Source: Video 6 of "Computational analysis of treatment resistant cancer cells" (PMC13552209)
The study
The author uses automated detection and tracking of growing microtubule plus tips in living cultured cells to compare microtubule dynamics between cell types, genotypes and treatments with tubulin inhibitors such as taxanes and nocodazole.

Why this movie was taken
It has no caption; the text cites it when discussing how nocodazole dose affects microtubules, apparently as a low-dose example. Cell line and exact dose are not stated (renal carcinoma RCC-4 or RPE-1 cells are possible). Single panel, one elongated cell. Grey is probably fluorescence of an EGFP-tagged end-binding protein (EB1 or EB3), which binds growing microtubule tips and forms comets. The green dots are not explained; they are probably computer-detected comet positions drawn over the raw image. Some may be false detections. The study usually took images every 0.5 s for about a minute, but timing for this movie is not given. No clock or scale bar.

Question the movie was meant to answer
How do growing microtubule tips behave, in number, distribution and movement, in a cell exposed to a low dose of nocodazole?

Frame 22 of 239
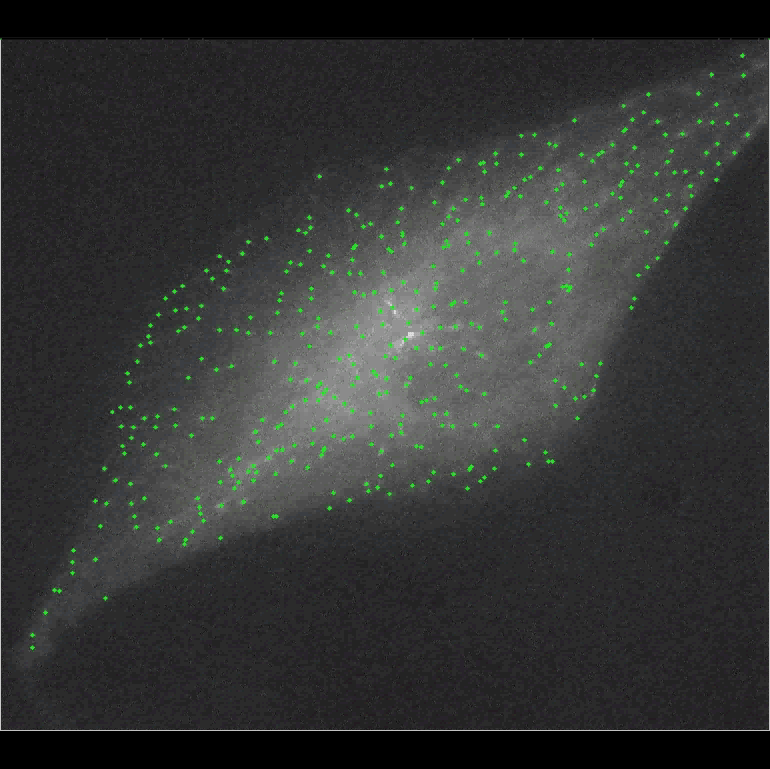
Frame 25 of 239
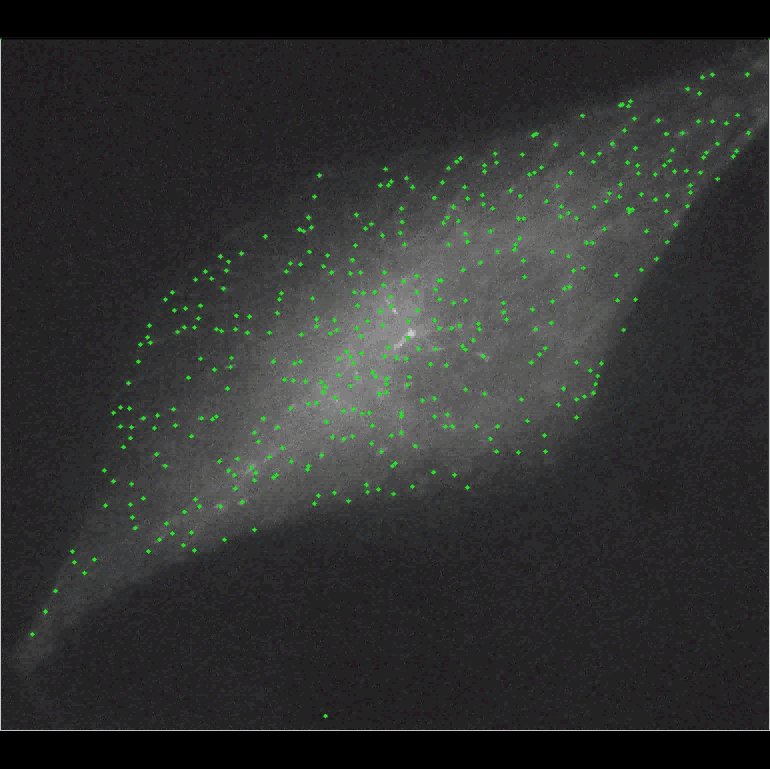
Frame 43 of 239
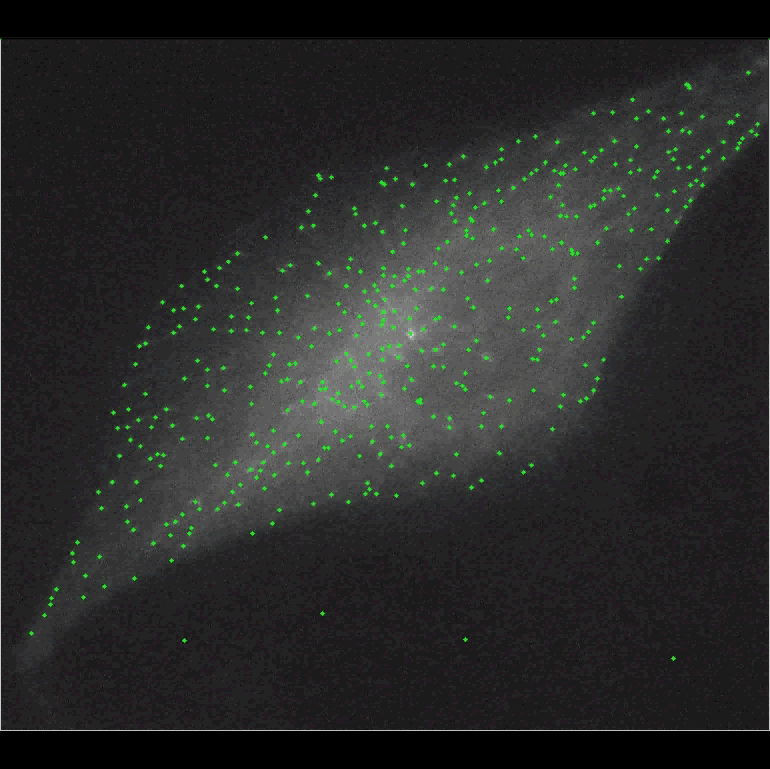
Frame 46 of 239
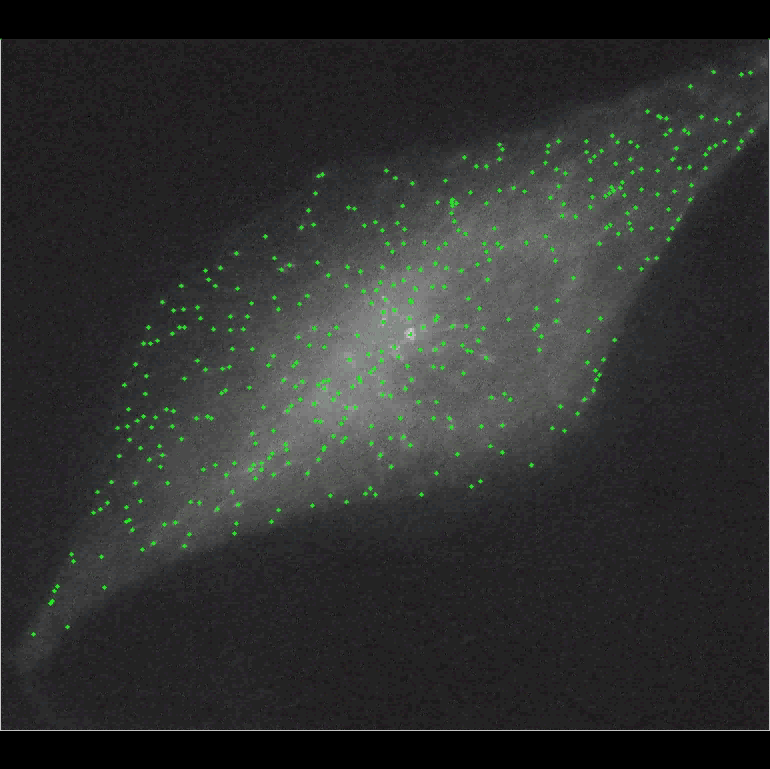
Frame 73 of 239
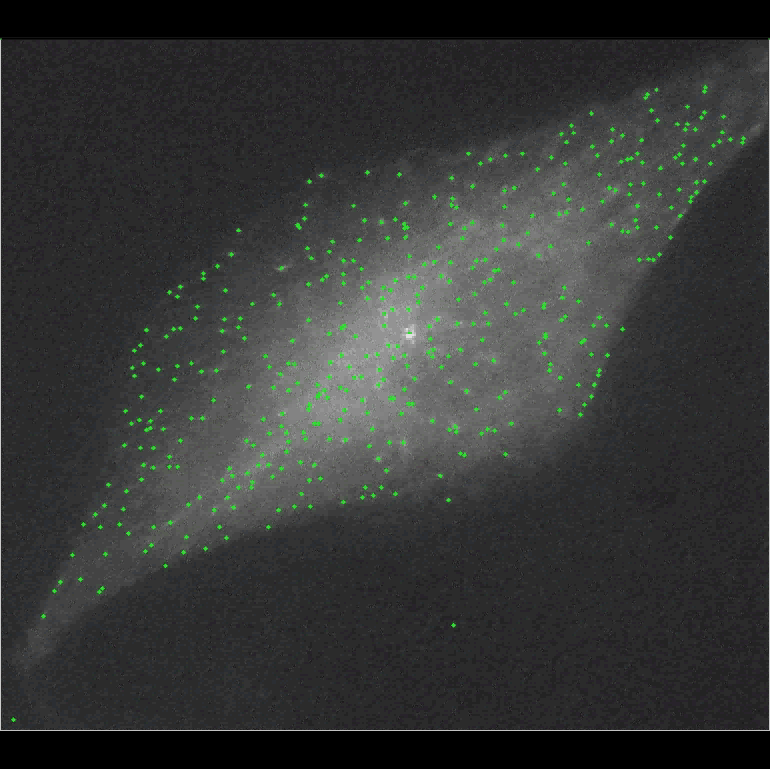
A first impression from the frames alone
A stalled row keeps its EB while neighbouring ends keep advancing. Frames: the row edges outward early, then stops but stays visible over about 15 images, while the nearby oblique streak still advances. Established: a paused end normally loses its cap and EB within seconds. Inference: nocodazole may create a state in which tubulin exchange renews a cap with almost no net elongation, or EB may sit on damaged or repaired GTP-tubulin islands in the lattice. A stable EB-positive pause would be a distinct dynamic state, not simply slow growth.

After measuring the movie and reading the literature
A microtubule tip halts briefly, then grows again
Near the centre of one drug-treated cell, one marked microtubule tip stood almost still for about 8 of 16 images and then crept on, which is a brief slowing shared by about 1 in 20 long-lived tips and not evidence of a new stable state.

The tests that could settle cause (photobleaching, a tubulin channel, focal stacks, dose series, untreated control) are not available. What follows is one cell.

The first reader saw a row of end-binding-protein spots stop while a nearby streak advanced. The 46 frames are 16 different images, because each is shown three times. Drift, bleaching and frozen compression do not explain the sight.

The contrast is there. The oblique streak advances at 0.544 +/- 0.030 px/image while the residual edge of row A is flat, 0.007 +/- 0.037. Since an opaque mark covers each comet centre, I also followed the marks. In row A the mark moves outward at 1.32 px/image, then makes no advance for about 8 images (-0.21, CI -0.37 to -0.13), then creeps at 0.30 and later 0.22, and appears to return to 0.54 after image 43. This corrects my first reading that it crept all along: the early half is a halt. It also shifts sideways by 3.4 px, so microtubule movement may be mixed with growth.

It is a brief halt, and not rare. Sixteen of 159 tracks at that time are as slow or slower. Seven of 145 long tracks move, slow for 16 images and move again; in Video 2, also nocodazole, 4 of 79 do. No untreated movie can be measured alike, so the drug's part is unknown.

Row B is less clear. Of four tracks there, one clearly crosses, two move at ordinary speed over a short stretch, and one barely moves for 11 images. Successive comets are therefore shown once, and a nearly fixed tip once.

Slow windows are commoner near the focus (25 of 74) than far away (46 of 390), but shuffled images give 3-8 false slow windows near the focus. Growth out of focus remains possible. EB signal in row A fluctuates near noise, partly perhaps through inpainting, so a continuously kept cap is not shown.

The source cites this movie only for faster growth at low dose and reports longer pauses at 40 nM in pVHL30 cells, inferring pauses from gaps in the EB signal. Its figures could not be opened. PMC8606533, opened, already reports slower EB3 comets at nanomolar nocodazole and nearly stationary EB-positive ends at higher dose. What is left is a few single-track examples.

I conclude: one brief EB-positive slowing seen; a distinct stable state and its mechanism untested, about 8% likely.

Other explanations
Shares sum to 100% with the best explanation. 
1) Growth out of the focal plane near the nucleus: 15%. For: slow windows are commoner within 60 px of the focus (25 of 74) than beyond 200 px (46 of 390). Against: false linking explains some of it; shuffled image order gives 3-8 slow windows near the focus in place of 25. One plane cannot decide. 
2) Several overlapping or successive comets: 12%. For: one of 4 tracks clearly crosses row B; a second marker appears at 464-468 in row A at times. Against: one of 4 tracks in B barely moves, and one marker sits in A in all 16 images. 
3) A distinct state, a cap renewed with nearly no net growth: 8%. For: EB signal at a halted marker for about 8 images. Against: it is brief and common at 5%, signal is not shown to be continuous; no exchange measured. 
4) Repaired lattice islands, aggregate or vesicle: 4%. For: fixed place. Against: object in A moves before and after; untested without tubulin. 
5) Drift, compression or repeated-frame artefact: 1%. Against: checks.

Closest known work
Nearest, opened: PMC8606533. EB3 comets in HT1080 cells at nanomolar nocodazole slow from 329 to 236 nm/s and shorten from 1252 to 525 nm; some ends show smaller displacements at 30-50 nM; at higher dose EB comets remain while microtubules are nearly stationary (data not shown). Same: slow or nearly immobile EB-positive ends on nocodazole. Differs: near-stationary ends were at higher dose, and no slow-then-resume track was shown in the passages read. Left as new: only single-track examples of slowing and resuming with EB present, without a control. 
PMC5383399 (opened): KIF21B slows EB3 comets and stalls ends; differs: motor overexpression. 
PMC13229199 (abstract only): EB1 at GTP-tubulin repair sites after spastin damage; differs: no nocodazole test. 
PMC6035287 (abstract only): CLASPs suppress catastrophes; mechanism only. 
PMC13552209: source, text opened.

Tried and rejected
My earlier claim of steady creep throughout u9-24 was rejected: the first half shows no advance. My earlier claim that at least four tracks pass through row B was also rejected: 1 of 4 clearly crosses. Enrichment of slow windows near the focus was weakened by the shuffled null: 29-51 false windows in all, 18-32 of them slow. Linking is otherwise real: 608 tracks of 15 or more detections against 8 shuffled. Kymographs along eight lines were suggestive only. A box fit of all row-A markers mixed tracks and was dropped. Residual edges alone were not trusted, as inpainting removes comet centres. The move-slow-move count has no untreated control. No speeds in micrometres: no scale bar or clock.

